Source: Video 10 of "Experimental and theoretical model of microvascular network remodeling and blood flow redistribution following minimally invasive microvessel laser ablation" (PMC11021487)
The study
The authors use a multiphoton laser to block selected arteries and veins in the skin of living mice, seen through a dorsal skinfold window chamber, and follow vessel diameter, blood flow and network layout for up to 30 days.

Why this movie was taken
It is one of a series on ablation Region 3, where an artery/vein pair was ablated; this one is day 23 after ablation. The mice are αSMA-DsRed/Tie2-GFP double transgenics (FVB). Most of the movie is bright-field intravital microscopy, with blood appearing red. Towards the end the view switches to the DsRed channel (smooth muscle cells), then the GFP channel (Tie2-positive endothelial cells). Single field of view. Printed labels: A, artery; V, vein; yellow arrowheads point to artery segments. The paper says brown areas mark ablation. No clock or scale bar is visible in the supplied frames; frame interval and playback speed are not stated.

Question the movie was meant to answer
On day 23, is blood moving in the labelled vessels and in which direction, and what vessels are present in the ablated area?

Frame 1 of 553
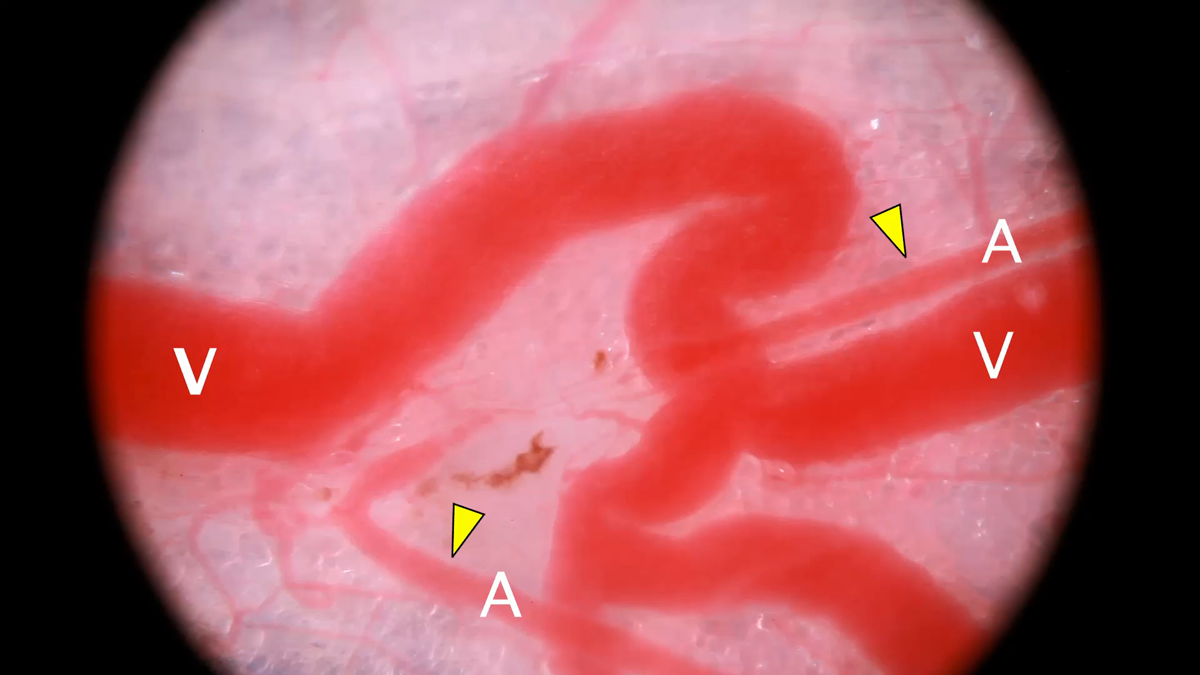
Twenty-three days after an artery/vein pair was ablated, this skin microcirculation has a broad, blood-filled venous path around the injury, while the labelled artery segments show no equally wide connection across it. Haemoglobin in the red cells supplies the contrast. Normally, arteries wrapped in contractile smooth muscle deliver blood to arterioles and capillaries, and wider, thinner-walled veins collect it. Blocking a pair changes pressure and wall shear in the neighbouring vessels. In other vascular beds, raised flow drives outward remodelling and reduced flow inward remodelling, which brings endothelial shear back toward its set point (PMC12271748).

Here the vein arches and folds back sharply beside the brown ablation marks, joining the venous branches on the far side. In the authors' day 6 movie of this site the same route was a thin, winding collateral about twice as wide as the lower artery; now the arch is about three and a half times as wide as that artery. The vein has therefore enlarged around the injury, probably because it took over the blocked vein's flow. One artery segment runs beside the vein to the fold. The other bends near a small-vessel network and sends a tapering branch toward the marks, where only fine vessels are visible; these may be new sprouts or surviving capillaries.

Filled lumens in one frame show that blood is present, not that it is moving.

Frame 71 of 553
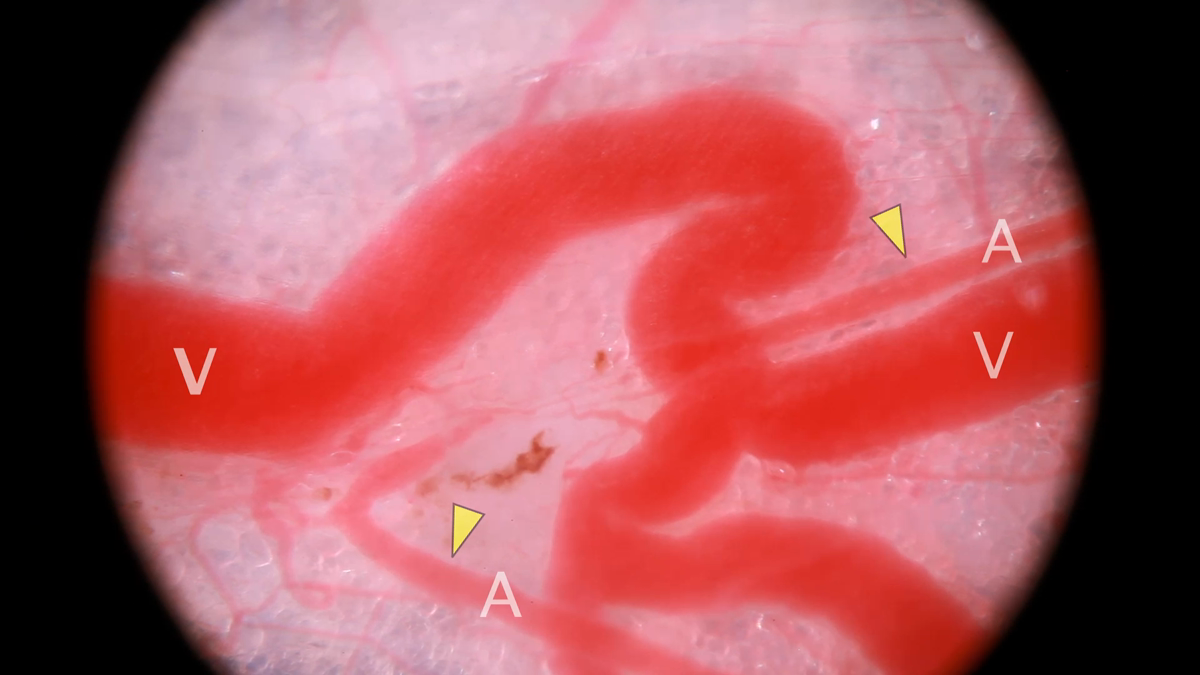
Blood is moving through both labelled arteries, and in each it heads toward the injury. Red-cell texture slides along the lower artery to the bend at roughly a tenth of the vessel's width per frame, turns the corner and continues up the tapering branch toward the ablation marks. In the upper artery it runs toward the venous fold. Two segments fed from their far ends fit collateral back-filling after the artery between them was blocked. The authors describe both flows as reversed; the direction before ablation is not shown here.

The veins carry blood too. Fine texture along their margins streams from both tributaries toward the fold, round the arch and into the single wide trunk beyond the injury. The arch is therefore a working outlet rather than a filled dead end. The centre of the column shows no texture that can be followed, probably because cells there move too far between frames.

The venous fold, the lower artery and the tapering branch keep their calibre over this short, unknown time. Structural remodelling takes hours to days, so this movie shows its result. The upper artery seems to continue faintly across the fold, so it may reach toward the injury.

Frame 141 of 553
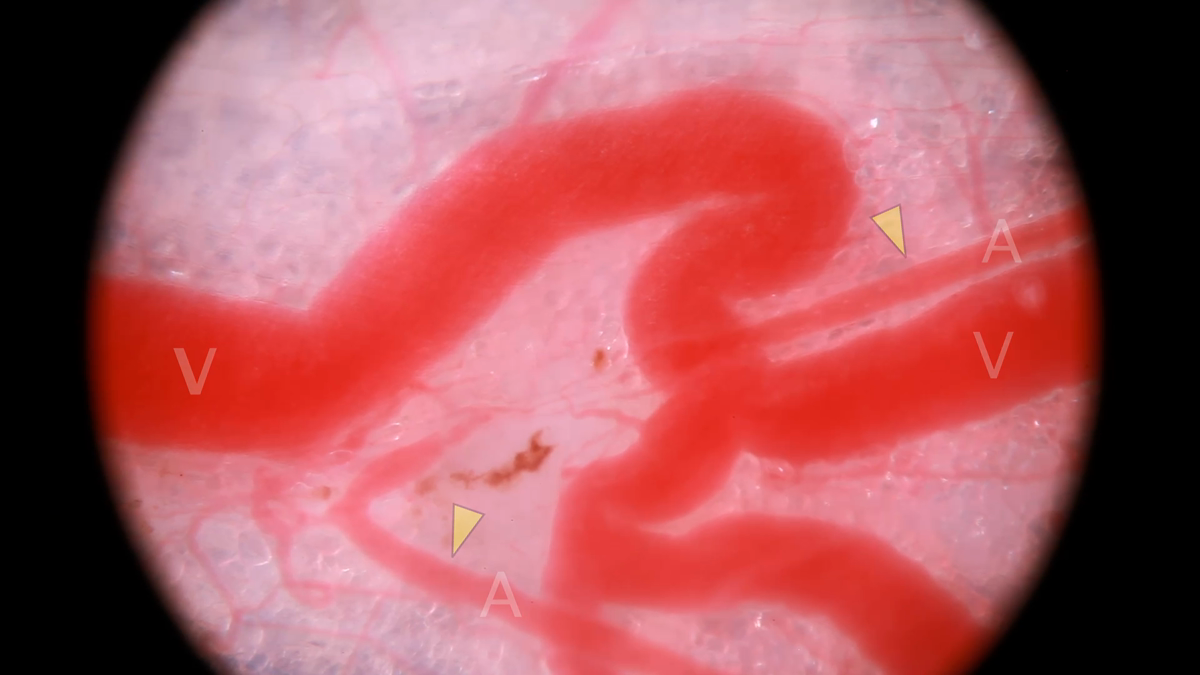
Both arteries keep sending blood toward the injury without reversing, and the veins keep draining toward the trunk beyond it. Texture in the lower artery and the tapering branch moves at the same pace as before, so the pressures feeding these segments are steady for now.

The lower artery and veins hold their calibre, but the upper artery is beginning to widen slightly, by a few per cent, and its blood column darkens a little. A slow relaxation of its smooth muscle would do this, and a slight change in the tissue's position might contribute.

The paired artery and vein still differ in how much blood they hold. The artery's column is narrower and paler, and a thin strip of tissue separates it from the vein. The shallower layer of red cells in the artery probably explains most of the paleness, with higher oxygenation perhaps adding to it.

The fine vessels near the injury remain visible without clear further change.

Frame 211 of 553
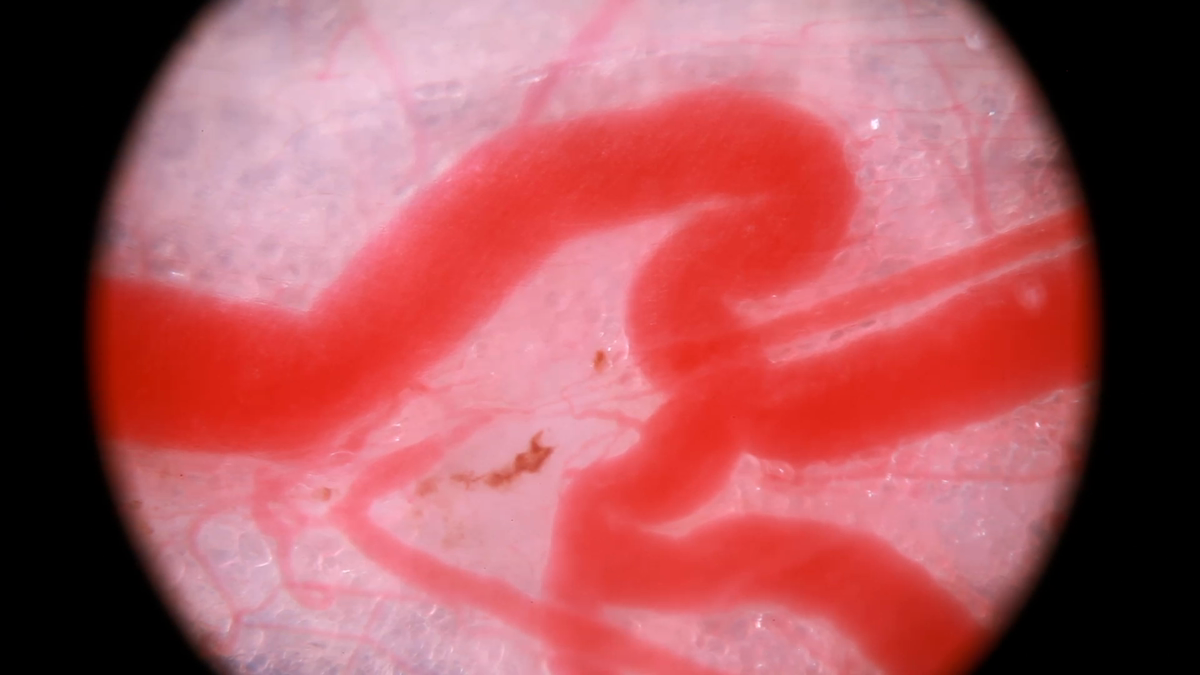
The lower artery's blood divides at its bend. Most of it probably turns into the tapering branch, while some leaves through a short, thin link into the small-vessel tangle beside the bend. Texture in the tapering branch moves about a quarter slower than in the artery feeding it, although the two are about equally wide, which fits part of the flow escaping at the corner.

The small vessels here form loops around clusters of rounded, clear cells, probably adipocytes. In skin fat generally, such loops deliver oxygen and exchange lipids. Blood in the main loop vessel moves steadily toward the tangle next to the large vein, so this loop is a tributary on the draining side rather than an outlet fed from the artery's bend. The tangle therefore probably collects from both the artery and the loops and empties into the vein, though the last junction is blurred.

The upper artery still sends blood toward the fold and the venous arch drains the other way, into its trunk. The lower artery and arch keep their calibre; the upper artery is very slightly wider again.

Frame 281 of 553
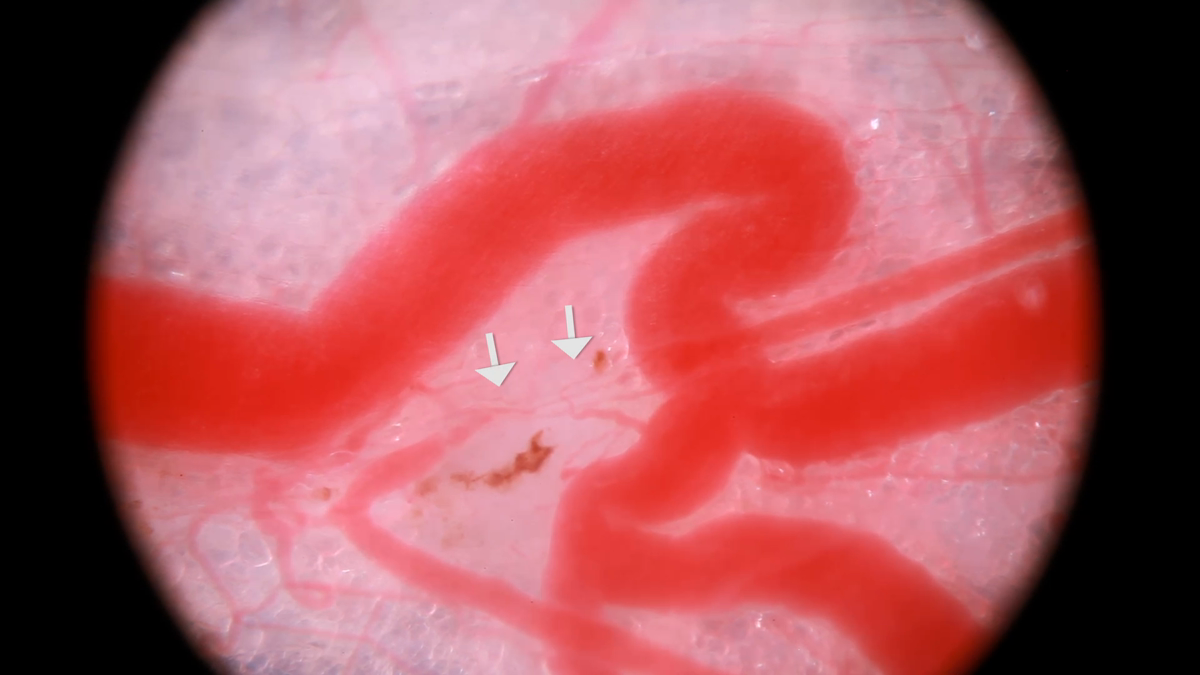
The arterial segments still push blood toward the injury, and the authors' new arrows single out the fine vessels that could receive it. The authors describe these as capillaries that do not appear to connect the ends of the ablated artery, and the flow agrees with two separate outlets better than with a bridge: blood approaches the gap from both sides, so neither artery is visibly supplying the other.

The tapering branch narrows into pale threads. One short vessel at its tip probably carries blood back to the margin of the large vein. On the far side of the injury another thread reaches the venous fold. Pale lumens are expected of vessels holding a thin layer of red cells. Because laminar conductance rises roughly with the fourth power of radius, even several in parallel would carry far less than the original artery. If flow through them persists, shear could enlarge them and recruit smooth muscle.

The large vessels hold their calibre over this interval. The brown deposits stay fixed beside the threads; they may be iron pigment from broken-down red cells.

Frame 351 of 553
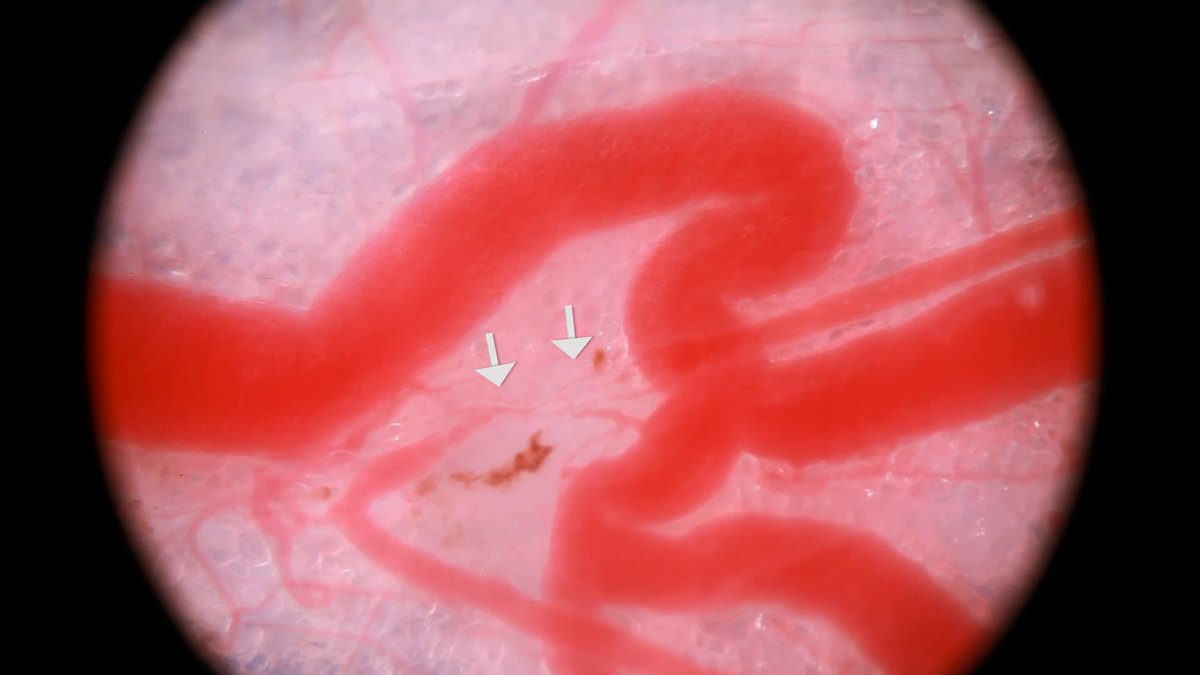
The network is in a steady flow state: both arteries still deliver toward the injury, and the veins still drain toward the trunk. The widest thread on the fold side of the injury shows faint texture moving into the vein, so it is probably perfused and behaves as a small draining vessel. The paler threads in the middle of the gap give no reliable movement; slow flow, very few red cells or trapped blood would all look alike there.

The lower artery, tapering branch and vein keep their calibre. The upper artery is now almost a tenth wider than at the start, having gained mostly on the side away from its vein, while its flow pace has not clearly changed. A mild relaxation of its wall would explain this, though a small tilt of the tissue cannot be excluded.

A small pale spot over the vein beside the upper artery stays in place, so it probably lies in the wall or overlying tissue.

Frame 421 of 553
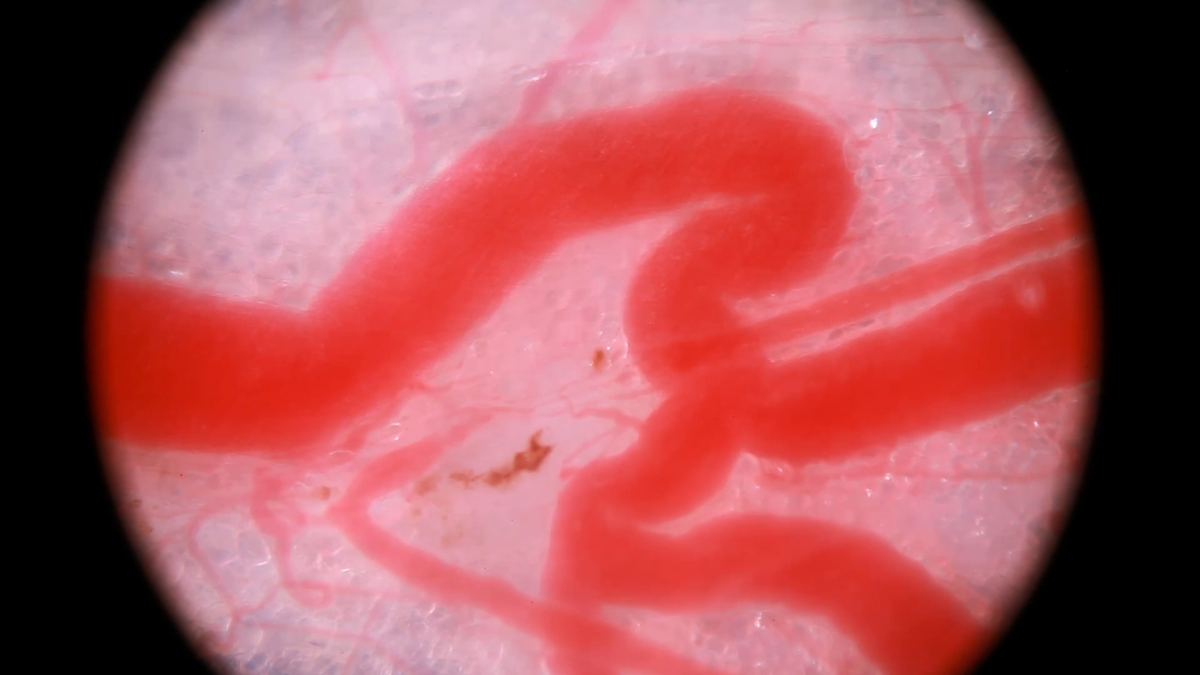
Blood keeps arriving at the injury from both arteries, and its small outlets become easier to place now that the authors' arrows are gone. A fine vessel along the venous margin carries blood away from the tip of the tapering branch, back toward the tangle at the arterial bend, and another thread joins the vein's edge on the far side of the injury. At least some of the threads are therefore ordinary capillaries or venules draining arterial blood into the vein, rather than links between the two arteries. Overlap in depth hides several junctions, so an additional fine link is not excluded.

The venous arch and fold and both arteries keep their calibre over this interval, and the direction of flow does not change. Arterioles in other skin preparations often show vasomotion, rhythmic tightening and relaxing of smooth muscle. None is visible here apart from the upper artery's slight, one-way widening, and the unknown timescale means slow cycles could be missed.

Sustained smooth-muscle coverage along a thread would favour an arteriolar identity, though it would not prove a link; endothelium alone would fit capillaries better.

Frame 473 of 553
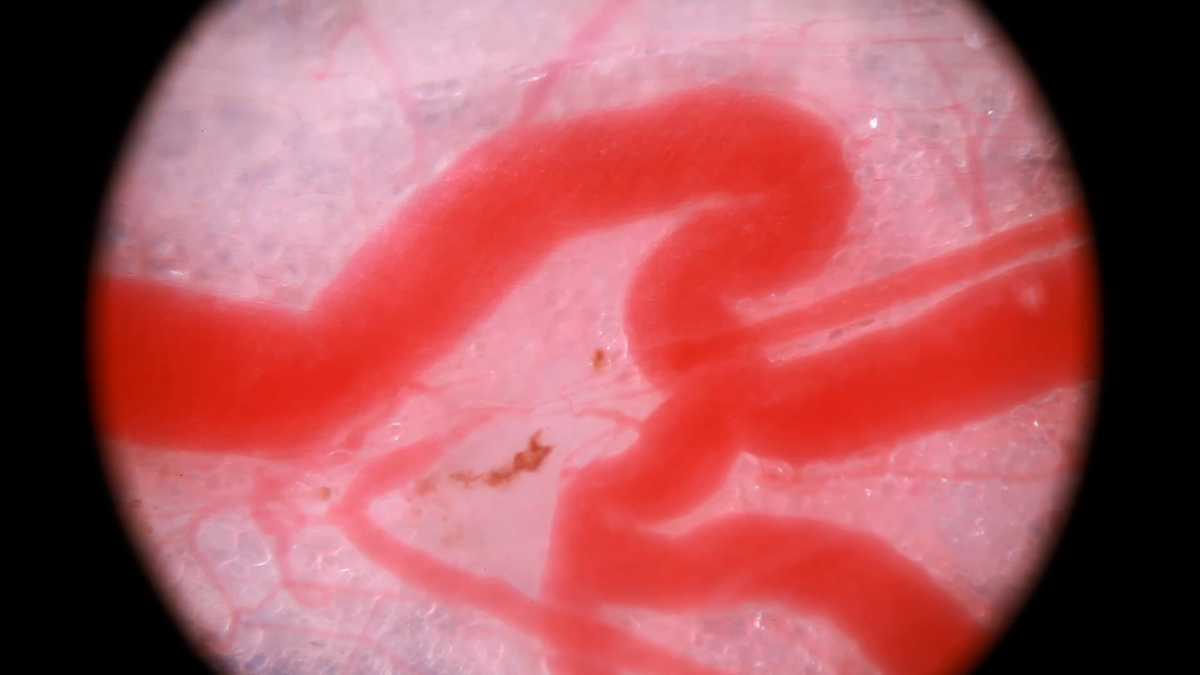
The network again did not visibly change, and flow is as before: the lower artery feeds the bend and tapering branch, the upper artery feeds the fold side of the injury, and the vein drains both sides into its trunk. The last of the bright-field view therefore adds no stasis, reversal or new connection.

The constancy is informative. On the authors' account, arterial flow in this region was already reversed on day 6 and still was on day 20, with the distal upper artery stagnant at first. Here both segments run smoothly, so the upper artery has regained through-flow even though the direct arterial route has not returned.

A short stub at the vein's edge, across the injury from the tapering branch, keeps the same contrast, so its column of blood is neither clearing nor filling. The upper artery ends the bright-field view about a tenth wider than it began, while the lower artery and the veins match their starting calibre. Which threads carry smooth muscle is still open.

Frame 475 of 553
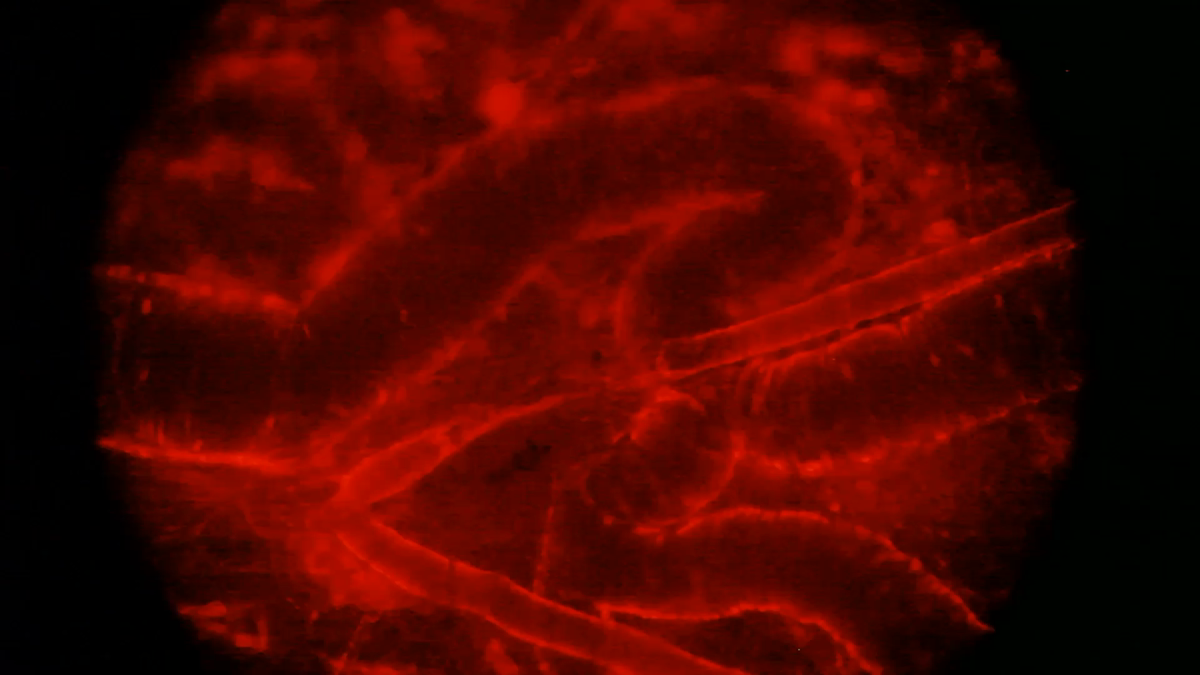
The smooth-muscle view now shows how differently the two sides of this circulation are built. αSMA-DsRed forms nearly continuous sheaths along both arteries, fitting resistance vessels that regulate calibre. The vein has thinner, beaded margins with scattered short transverse bands, suggesting sparse mural cells around a compliant wall. Even the venous fold retains labelled edges, so this wide path is a muscle-bearing vein rather than a bare endothelial channel.

In the injury, the tapering branch keeps labelled walls that converge into a thin strand reaching toward the upper artery, whose broad sheath ends abruptly at the fold. The strand crosses ground where bright-field showed only pale threads and where blood approached from both sides, so it need not be a flowing arteriole. In the authors' day 6 movie the label stopped short of the burn on both sides, which suggests that the strand formed during repair and is not a leftover sheath. It could be a narrow vessel gaining smooth muscle or a track of αSMA-positive myofibroblasts; label does not prove an open lumen. The capillary loops around the adipocytes carry little distinct signal, as expected, apart from a diffuse labelled patch beside the arterial bend. The switch of channel, not any vessel response, produced this change.

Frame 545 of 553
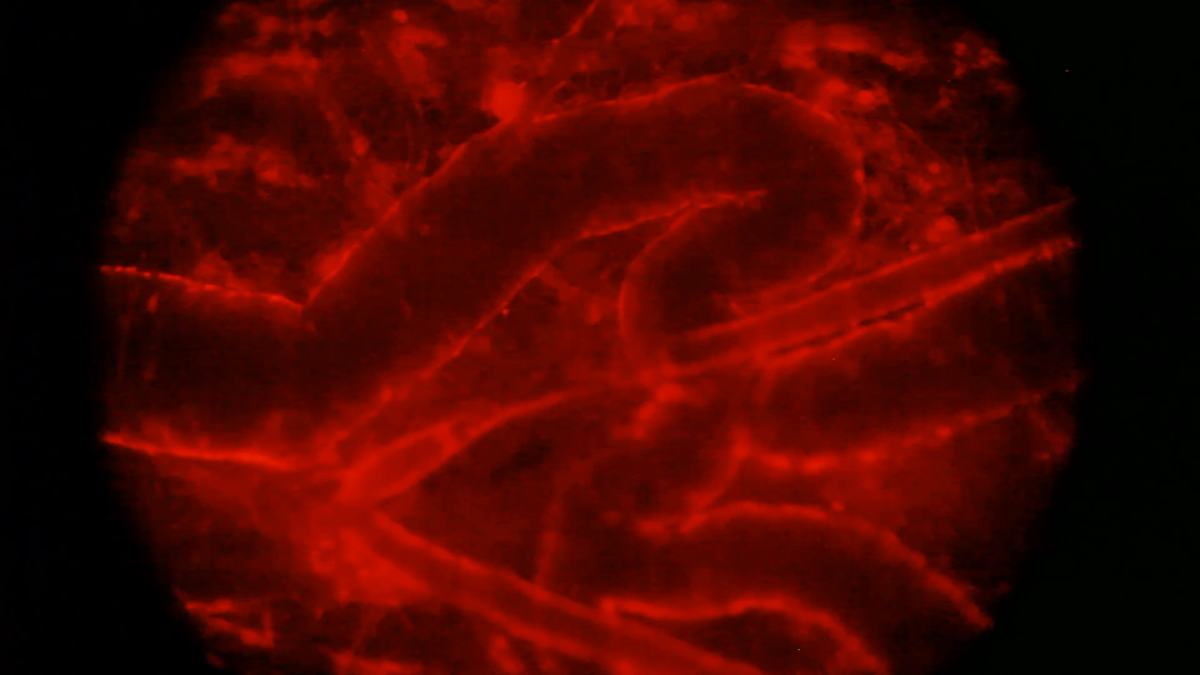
The vessels hold their calibre and layout; as the focus shifts through the tissue, it shows the muscle coat at different depths. The short transverse bands on the veins near the upper artery fade, while the margins of the venous arch and fold sharpen into thin lines. Those bands are therefore probably mural cells wrapped around the vein's near or far face, and the lines are the same kind of coat cut edge-on nearer mid-depth. The arch's muscle layer is thin but more continuous than my previous note implied, because its margins were then out of focus. A thin layer would let a vein widen and stay compliant while still adjusting its tone.

The upper artery and the strand in the injury blur and partly recover, so they probably lie at a different depth from the arch's mid-plane. The artery's blunt end is no longer distinct, so its abrupt stop may be partly a matter of focal plane. The strand keeps its course, but an open lumen and flow direction remain unproven.

